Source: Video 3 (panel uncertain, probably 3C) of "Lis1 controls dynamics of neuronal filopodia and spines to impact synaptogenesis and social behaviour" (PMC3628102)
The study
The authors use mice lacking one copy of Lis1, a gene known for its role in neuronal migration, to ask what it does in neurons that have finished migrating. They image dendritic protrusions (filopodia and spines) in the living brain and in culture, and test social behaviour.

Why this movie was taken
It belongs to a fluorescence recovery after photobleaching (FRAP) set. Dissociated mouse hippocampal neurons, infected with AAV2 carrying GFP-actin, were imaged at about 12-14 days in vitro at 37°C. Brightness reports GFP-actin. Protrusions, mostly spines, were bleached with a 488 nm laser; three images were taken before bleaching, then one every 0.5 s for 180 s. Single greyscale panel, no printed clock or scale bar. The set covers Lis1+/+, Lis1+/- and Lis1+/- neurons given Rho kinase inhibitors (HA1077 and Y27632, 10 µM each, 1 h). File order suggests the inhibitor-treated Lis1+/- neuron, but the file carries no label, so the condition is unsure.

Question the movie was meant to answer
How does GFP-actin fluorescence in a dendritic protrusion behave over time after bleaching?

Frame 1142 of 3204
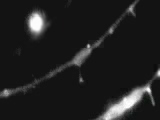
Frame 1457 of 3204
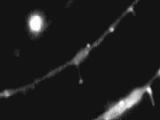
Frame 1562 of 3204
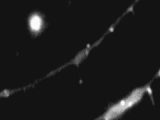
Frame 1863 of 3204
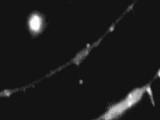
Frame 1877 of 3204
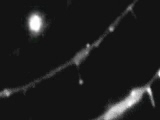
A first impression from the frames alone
Three separate protrusions on two processes become longer in nearly parallel directions during the second half. The frames show the bleached spine's tip moving away from its shaft (mostly frames 1142 to 2164). The distal spur changes from a short stub to a thin thread (clear from about frame 1877). The neighbour's filopodium-like protrusion also ends longer than it began. All three extend toward roughly the same side of the field. The notes treat the spine's change as its own, perhaps laser damage, yet two unbleached protrusions change the same way. Inference: a shared cause is possible, such as a general shift toward protrusion growth (of interest if Rho kinase is inhibited), flow of medium pulling free tips, or a slow tilt or focus change that reveals more of each tip. This weakens a purely bleach-induced explanation of the spine's lengthening.

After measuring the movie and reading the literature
Three protrusions lengthen; cause not shared or settled
In this bleaching movie the bleached spine and two unbleached protrusions all end up longer, partly exaggerated by late brightening of the image, in a neuron that the paper's figure shows to be the untreated mutant, and ordinary protrusion movement explains it best.

What this movie cannot test comes first: there is no z-stack, membrane marker or unbleached field, so the cause of any lengthening stays open.

What is seen is clear. Three of three named protrusions end longer. The bleached spine grows from 16.6 to 21.0 px from shaft to tip, by a similar amount against the knob, and brightness explains little of it. It starts right after bleaching and is nearly finished by frame 2200. The neighbour's protrusion gains 14%, about half from its tip and half from its base sliding away. The distal spur roughly doubles, but in fits, and much of its course follows brightness.

Imaging contributes. Two small stubs on the same dendrite also seem to lengthen, and their changes follow brightness at r 0.96 and 0.70; matched for brightness, smaller gains remain. Shafts broaden late. A focus change can reveal faint tips. It does not easily carry a compact spine head several pixels.

Is the cause shared? The evidence is thin both ways. The spine's increments run opposite to the neighbour's (r -0.52, p 0.046 before correcting for three tests), while spur and neighbour tend to rise together (r 0.49, p 0.06). All five lengthening protrusions lie on the lower side, and the single upper knob measured does not lengthen. This counts somewhat against pure independence and for a tilt.

The condition can be identified. Fig 3B, labelled untreated Lis1+/-, shows this same spine, swelling and knob; Fig 3C matches sd9. Rho kinase inhibition is therefore very unlikely to be the reason.

The other movies limit the claim. The joint pattern appears in neither of the two other FRAP movies. The bleached spine itself also lengthens in wild type, from about 21 to 27 px by eye, but not clearly in sd9. With two of three bleached spines longer, a light effect is weakened less than the first reader thought. A long unbleached branch also grows in the wild-type field, which shows that such extension occurs without a local bleach.

The paper shows the displaced head in Fig 3B without comment that I found, and reports filopodial motility of this order in younger cultures, lower in the mutant. PMC9998662 shows routine protrusion and retraction within minutes. What is new is only this instance, plus a caution: an ROI left at the original head position loses most late signal. Whether the published curve was affected is unknown.

Verdict: real lengthening, most likely ordinary, partly exaggerated by imaging.

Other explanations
1. Focus, tilt or gain alone: 15%. For: brightness tracking, broadening, same-side pattern. Against: a compact head moving 3-5 px; gains at matched brightness. As a contributor, very likely.

2. Bleaching or imaging light triggers lengthening: 15%. For: spine growth starts at once after the bleach; bleached spines lengthen in 2 of 3 movies (this one and, by eye, sd7). Against: sd9 does not; in sd7 and here unbleached processes also change. Light on the whole field could act on these too; no unlit control.

3. Shared growth signal: 7%. For: same sign, spur-neighbour r 0.49. Against: spine-neighbour -0.52 (weak); two different processes.

4. Flow pulling tips: under 3%. Against: the bright body and bases drift left about 3 px while lengths grow downward. Flow was not measured.

5. Rho kinase inhibition: under 3%. Against: Fig 3B labels this same spine untreated Lis1+/-; Fig 3C matches sd9, which does not lengthen.

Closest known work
Nearest: PMC3628102, the source (opened by passages and figures): motile filopodia, shorter and slower in Lis1+/-; Fig 3B shows this spine displaced. New here: lengths for one spine and two unbleached protrusions in one FRAP movie.

PMC9998662 (opened by passages): dendritic filopodia in cultured cortical neurons, 5 s frames for 5 min, routine protrusion and retraction. Same behaviour and timescale; no bleaching.

PMC2771285 (opened by passages): spines called remarkably dynamic in size and shape. No coordinated lengthening in the passages read.

PMC4736993 and PMC4122166 (opened by passages): FRAP of spine actin; no elongation during FRAP in the passages read.

PMC3788765 (not opened): dynamic dendritic filopodia that touch one another.

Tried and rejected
My first draft said neither other bleached spine elongates; measuring sd7 contradicted this and it is withdrawn. It also said the neighbour lengthens mainly by its base and that the changes are out of step; a check shows about equal tip and base shares, and only weak evidence of asynchrony. First automated boxes failed (knob box on the shaft; tip profiles running into the neighbour), replaced in a check. Frame-edge and poorly matched landmark shifts in a check are unused. Frame-cadence spectra are confounded by the codec and by keeping every sixth frame, so no clock is claimed.

